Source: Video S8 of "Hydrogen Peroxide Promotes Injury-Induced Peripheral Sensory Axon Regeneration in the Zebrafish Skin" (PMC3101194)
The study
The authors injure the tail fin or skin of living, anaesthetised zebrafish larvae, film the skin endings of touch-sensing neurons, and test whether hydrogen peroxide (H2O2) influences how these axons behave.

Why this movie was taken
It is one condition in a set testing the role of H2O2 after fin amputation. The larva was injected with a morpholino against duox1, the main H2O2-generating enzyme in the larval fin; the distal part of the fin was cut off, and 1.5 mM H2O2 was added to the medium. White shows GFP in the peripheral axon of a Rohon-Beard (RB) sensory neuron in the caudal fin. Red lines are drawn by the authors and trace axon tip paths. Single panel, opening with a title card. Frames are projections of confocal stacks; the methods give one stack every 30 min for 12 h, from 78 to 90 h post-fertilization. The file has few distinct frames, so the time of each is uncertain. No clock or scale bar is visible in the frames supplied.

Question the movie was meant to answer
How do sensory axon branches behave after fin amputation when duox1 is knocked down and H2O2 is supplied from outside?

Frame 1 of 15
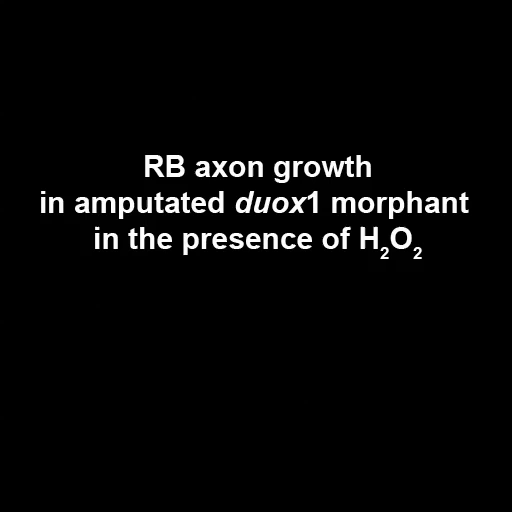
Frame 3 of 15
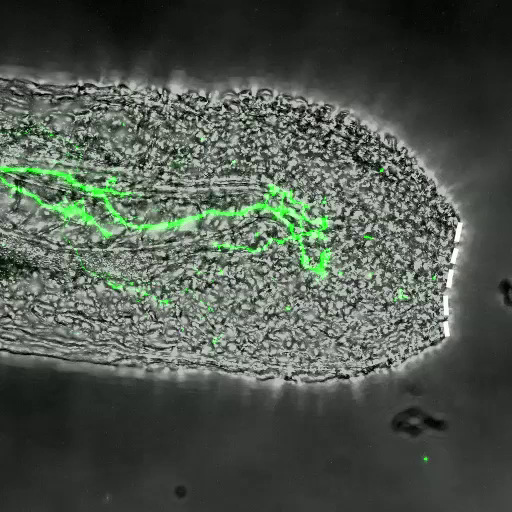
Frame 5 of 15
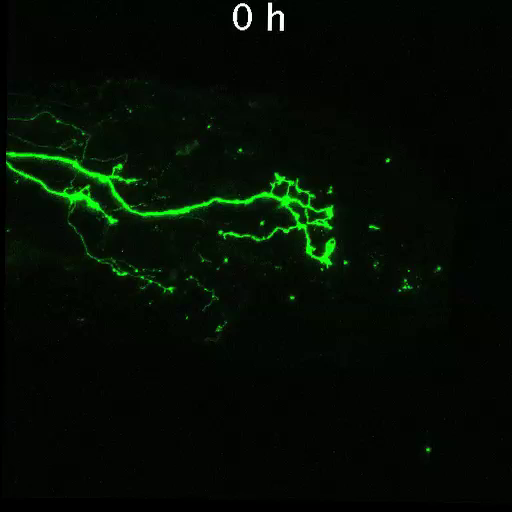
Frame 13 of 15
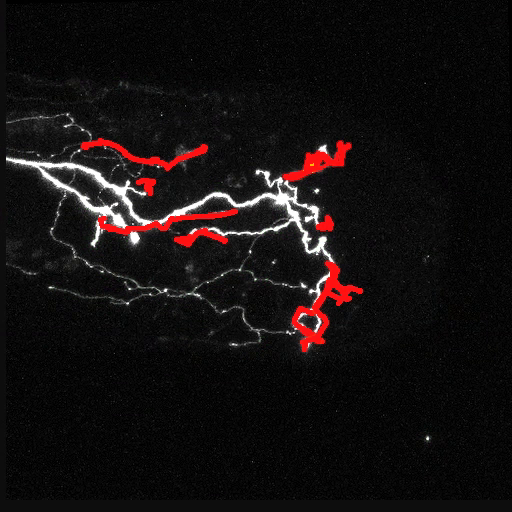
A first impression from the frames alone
A growing tip forks and its arms almost enclose a patch of skin before one continues. Frames: the traced path and the underlying axon in frame 13 outline a polygonal ring, and the earlier notes place the split by 6 h and the near-closure at 7 h. Established: arbors of one RB neuron normally show repulsion between sister branches. Inference: the arms may follow the borders of one or a few keratinocytes, so the epithelial mosaic would steer the axon. Near-closure without fusion, followed by growth of only one arm, also fits self-repulsion choosing a winner.

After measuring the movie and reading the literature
Regrowing nerve tip forks into a near-ring
A regrowing skin nerve ending splits in two and its arms curve round to nearly close a ring; two smaller rings, one on the same nerve and one in another larva, later opened when one side disappeared.

What cannot be tested comes first. No cell-membrane marker, z-stack or ablation is available, so neither guidance by keratinocytes, nor repulsion, nor contact between the arms can be decided. The frames are maximum projections of 3 um slices through a 20x air objective.

The observation itself holds. In Video S8 the ventral regenerating limb forks by 6 h and both arms curve back toward each other. Their tips are 27 px apart at 6 h and 6.7 px, about 6 um, at 7 h. At 9 h the gap is unresolved, a closed hole at thresholds 40-90 but not 120; at 10 h it is open again at 60 and above. The right arm points onward at about 36 um. The left keeps about 31 um: it stalls but is not lost, so selection of a winner is not shown.

I followed three rings in two larvae, and one side disappeared in two of them. The same arbor carries a smaller dorsal ring whose hole at threshold 60 shrinks 75, 65, 59, 55, 39 px from 1 to 7 h and is absent at 9 h, leaving a stub while the tip beyond grows on. Its closure at 1 h holds only at low thresholds. In Video S6 a ring is closed in 10 of 11 frames at threshold 60, but 3 of 11 at 90 and none at 110; one side then detaches and shortens. Of five other movies only S6 shows this cycle. S1, S3 and S7 contain enclosures from meeting or crossing branches, by eye without opening, so enclosure is not special to H2O2. S10 is too dense.

The plainest reading is ordinary branching in which two arms pass round the same patch of skin and one carries on. Sister repulsion alone is a poor account of arms that turn toward each other. Hole sizes differ two- to four-fold, which gives no sign of a single cell-sized unit, but the 0 h transmitted image does not resolve cells.

The paper pictures this larva in Fig 6C, including the traced ring, and repeats the rescue in Fig S5D, where the arbor is too dense to follow a ring. The passages read do not describe rings. The nearest paper opened reports regrowing skin axons that stall, skirt and turn. What is left is a small morphological event in a known class: near-closed rings of sister arms, two of three opening by loss of one side. The literature search was small and Sagasti 2005 was not read.

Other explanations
1. Arms follow keratinocyte borders (about 0.25; can coexist). FOR: polygonal outline. AGAINST: at threshold 90 the dorsal hole is 57-92 px and the ventral 221 px, and the dorsal one shrinks, so no single cell-sized unit is evident. Test needed: cell outlines. The only transmitted image is at 0 h and its texture correlates over 3-4 px, so cells are not resolved. Not testable.
2. Sister-branch repulsion alone (about 0.15). FOR: arms stay about 6 um apart at 7 h and the ventral gap re-opens at 10 h. AGAINST: arms turn toward each other; the gap is unresolved at 9 h; the dorsal and S6 rings stay closed in projection for hours, though weakly by threshold.
3. Overlap of arms at different depths, or blur, giving apparent closure (about 0.3 for closure; low for the fork and curvature). Frames are maximum projections of 3 um slices through a 20x air objective, and closure depends on threshold. Contact and fusion are not testable.
4. Drift, saturation or compression making the whole shape (below 0.05): the fork and both arms are present at four successive time points, 6-10 h; only the closure is threshold-dependent.

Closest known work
NEAREST OPENED: PMC2805760 (keyword passages): trigeminal axons cut at 78 hpf stall, skirt the edge of former territory or turn sharply. Same: turning and stalling of regrowing larval skin axons. Left as new: a fork whose sister arms nearly enclose a patch, and opening of small rings by loss of one side.
PMC2959082 (opened by keyword): review; neurites of the same type often touch then retract; cites Sagasti 2005, which I did not read. Same: withdrawal after contact. Differs: other neurons, no regenerating rings in the passages read.
PMC6450671 (opened by keyword): keratinocytes ensheath zebrafish skin axons along linear domains of the apical basal-cell membrane, so axons need not trace borders. No ring in the passages read.
PMC3780720 (opened by keyword): zebrafish peripheral axon regeneration; no match for loop, sister, bifurcation, fusion or repulsion.
PMC3549987 (not opened, abstract): motor axon branches arise by growth cone bifurcation.
PMC11361710 (not opened, abstract): keratinocyte migration and sensory axon regeneration.

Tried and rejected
Arm lengths at 9 h (path failure). Cell outlines from transmitted light (not resolved). Whole-arbor hole counts as a control (crossing branches in S1 dominate, so no fair rate). The red trace as evidence of closure (offset). Fusion (projection only). An H2O2 link: the close-then-open cycle was seen only in the two H2O2 films, but that is one larva each, growth differs, and enclosures also occur without H2O2. My earlier wording that the S6 ring was closed at thresholds 60-90 in most frames was too strong: it holds at 60, in 10 of 11 frames, but in only 3 of 11 at 90.

